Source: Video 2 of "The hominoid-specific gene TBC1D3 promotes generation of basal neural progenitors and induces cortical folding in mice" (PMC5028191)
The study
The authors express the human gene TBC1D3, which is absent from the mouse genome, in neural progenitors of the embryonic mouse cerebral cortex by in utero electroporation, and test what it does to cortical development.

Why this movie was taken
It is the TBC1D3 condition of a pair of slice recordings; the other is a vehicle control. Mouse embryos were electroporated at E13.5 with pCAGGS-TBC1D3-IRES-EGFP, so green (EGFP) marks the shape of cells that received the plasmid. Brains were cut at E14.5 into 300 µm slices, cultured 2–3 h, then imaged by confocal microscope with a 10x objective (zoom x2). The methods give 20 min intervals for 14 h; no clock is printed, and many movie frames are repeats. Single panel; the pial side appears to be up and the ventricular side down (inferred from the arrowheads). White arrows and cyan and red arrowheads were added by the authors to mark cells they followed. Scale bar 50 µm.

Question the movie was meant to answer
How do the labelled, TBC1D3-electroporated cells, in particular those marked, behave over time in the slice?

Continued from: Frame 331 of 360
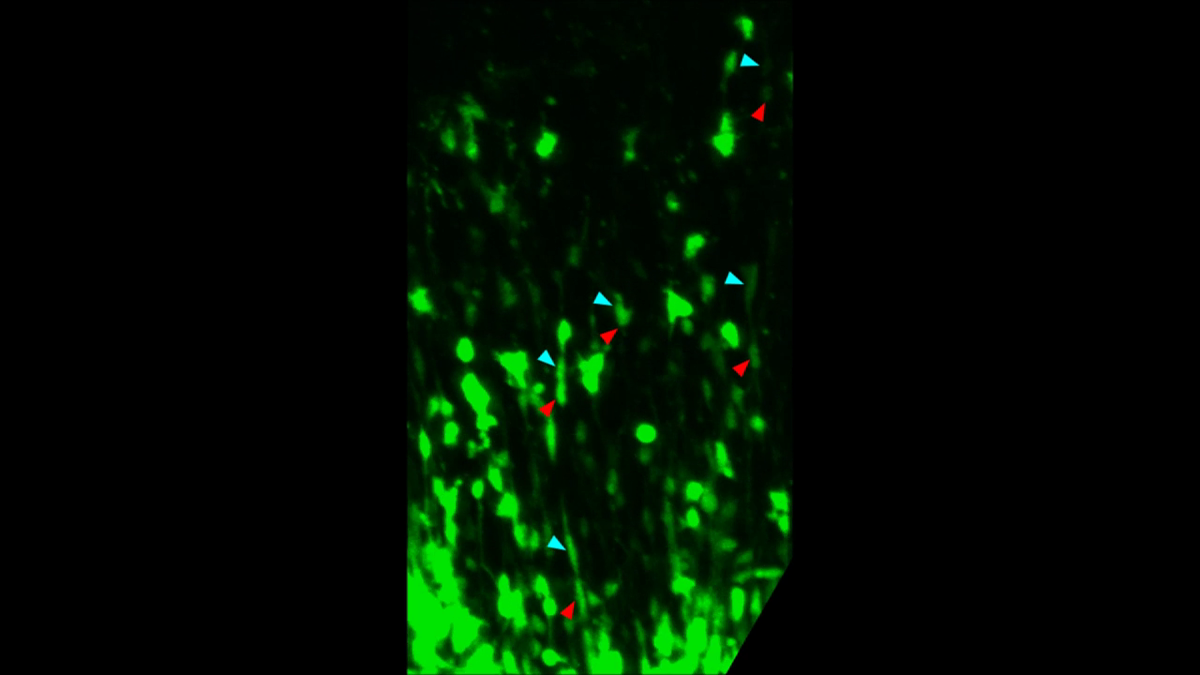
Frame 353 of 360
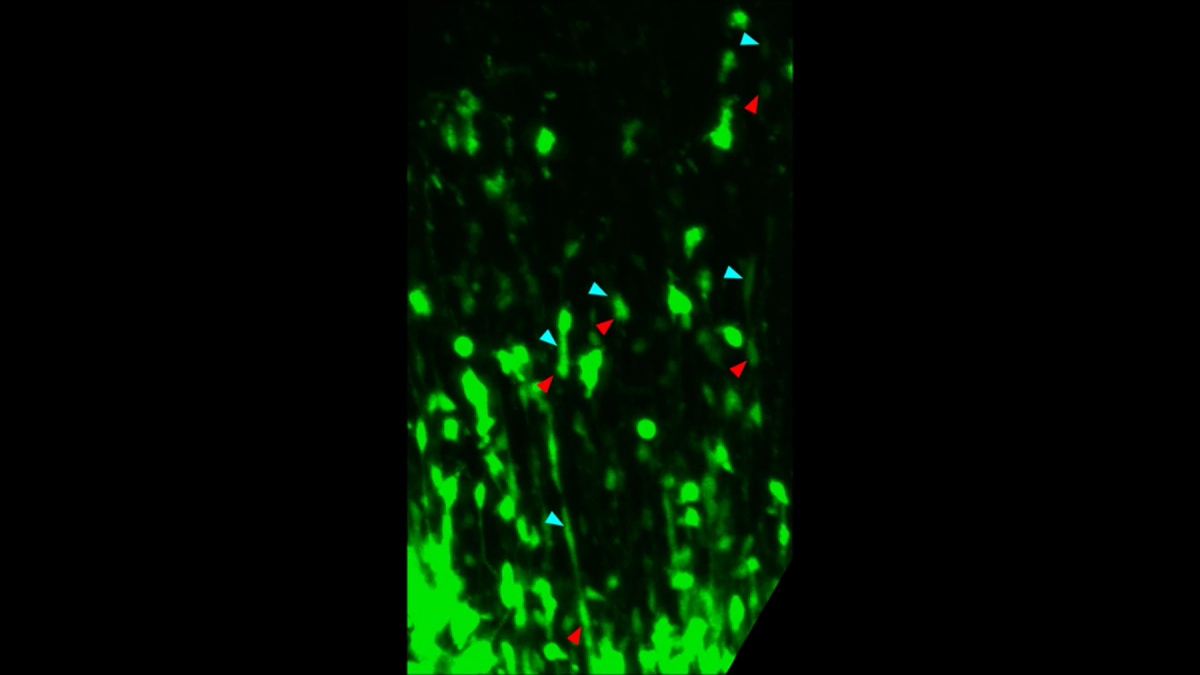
The newest daughters now move apart along the radial axis, the pial one outward and its sister toward the ventricle, so the distance between their somata grows about one and a half times, from roughly 35 to 50 µm, over about two time steps. Neighbours shift only slightly, so drift cannot explain the opposite directions. Both stay thin, and a fine strand lies between them. Each is probably extending processes and pulling its soma along them, but the overlapping strands hide which process belongs to which cell.

The jumping cell's daughters keep advancing pialward together, by about 15 µm, and the cell ahead moves outward at nearly the same pace, so the three travel as a file. An unmarked spindle behind them thins and lengthens without its soma following.

Near the pia, the faint pair appears to spread further, mainly through its outer member, though both are very dim. The central and first presumed pairs mostly follow the tissue shift. No marked daughter rounds or divides again, but mouse radial glia at this age take about 20 h between divisions (PMC4529158), so the recording is too short to tell whether any remains a progenitor.

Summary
Radial glia at the ventricle supply the cortical wall with progenitors and neurons. Daughters that detach can move basally and, if still progenitors, divide there. The movie holds 36 time points, nearly 12 h at 20 min per step (the stated 14 h would need about 24 min), and shows EGFP-labelled, TBC1D3-plasmid cells doing both. Times here use 20 min. At about 1 h, one marked cell has probably divided far from the ventricle, although a neighbour obscures the split. A second translocates pialward, rounds and divides by about 4 h. A faint cell near the pia jumps about 18 µm in one step and apparently divides by about 7 h. Another withdraws its ventricle-directed process, advances, stalls, then jumps about 14 µm and divides by about 8 h. The last rounds at about 9.5 h, shifting about 10 µm toward the ventricle, and divides at about 10 h. All five resulting pairs lie roughly along the radial axis. The daughters then lengthen, migrate or stay, and none visibly divides again. Actomyosin and microtubules probably drive these movements, but EGFP reports only cell shape.

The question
Partly answered. The marked cells divide outside the ventricular surface: two clearly after rounding (frames 101–121 and 281–321), one clearly with a pialward jump (221–241), one faintly with a jump (191–211), and one probably (11–31). Their daughters mostly re-elongate. This resembles basal progenitors, and the jumping divisions resemble outer radial glia; the bright jumping cell kept a pia-directed process while it advanced. The movie does not establish that identity, because no marker is present, and mouse basal radial glia without TBC1D3 also translocate before mitosis (PMC4529158). It also cannot show that TBC1D3 causes the behaviour. In the paired control movie the authors mark a single cell, which also moves pialward and divides at about 10 h. One against five marked divisions is in the expected direction, but the cells were selected and the slices differ in labelling. Daughter fate remains open, since the recording is shorter than the roughly 20 h radial glial cell cycle at this age (PMC4529158).

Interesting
1. Two divisions follow a pialward jump, one follows a short shift toward the ventricle, and one follows rounding in place. Basal progenitor types may be mixed, or one type may vary. I am confident for the bright jumping cell, less so for the faint one, and unsure whether the ventricle-directed shift is more than the drawing in of one end. Faster 3D imaging with myosin inhibition, followed by Sox2, Hopx and Tbr2 staining, would test this.

2. Sister pairs diverge in behaviour. The jumper's daughters travel pialward together and the newest pair moves apart. The first pair separates, closes again and reopens late, and the central pair, well separated at frame 191, closes from about frame 221 and shares one outline from 301. This could reflect shared or unequal process inheritance. I am moderately sure, since overlap in depth could mimic closeness. Sparse membrane labelling with post-imaging fate staining would help.

3. An unmarked cell loses its long ventricle-directed process around frames 201–221, becomes oval by 241, and is nearly round from about 271 to the end, over 2.5 h without dividing. Apical mitoses in comparable mouse slices lasted under 1 h (PMC4529158), so it could be arrested in mitosis, stressed or dying. I am confident that it is one cell, because it can be followed at every time point; its state is unknown. A live histone reporter and cleaved-caspase-3 staining, in control slices too, would distinguish these.

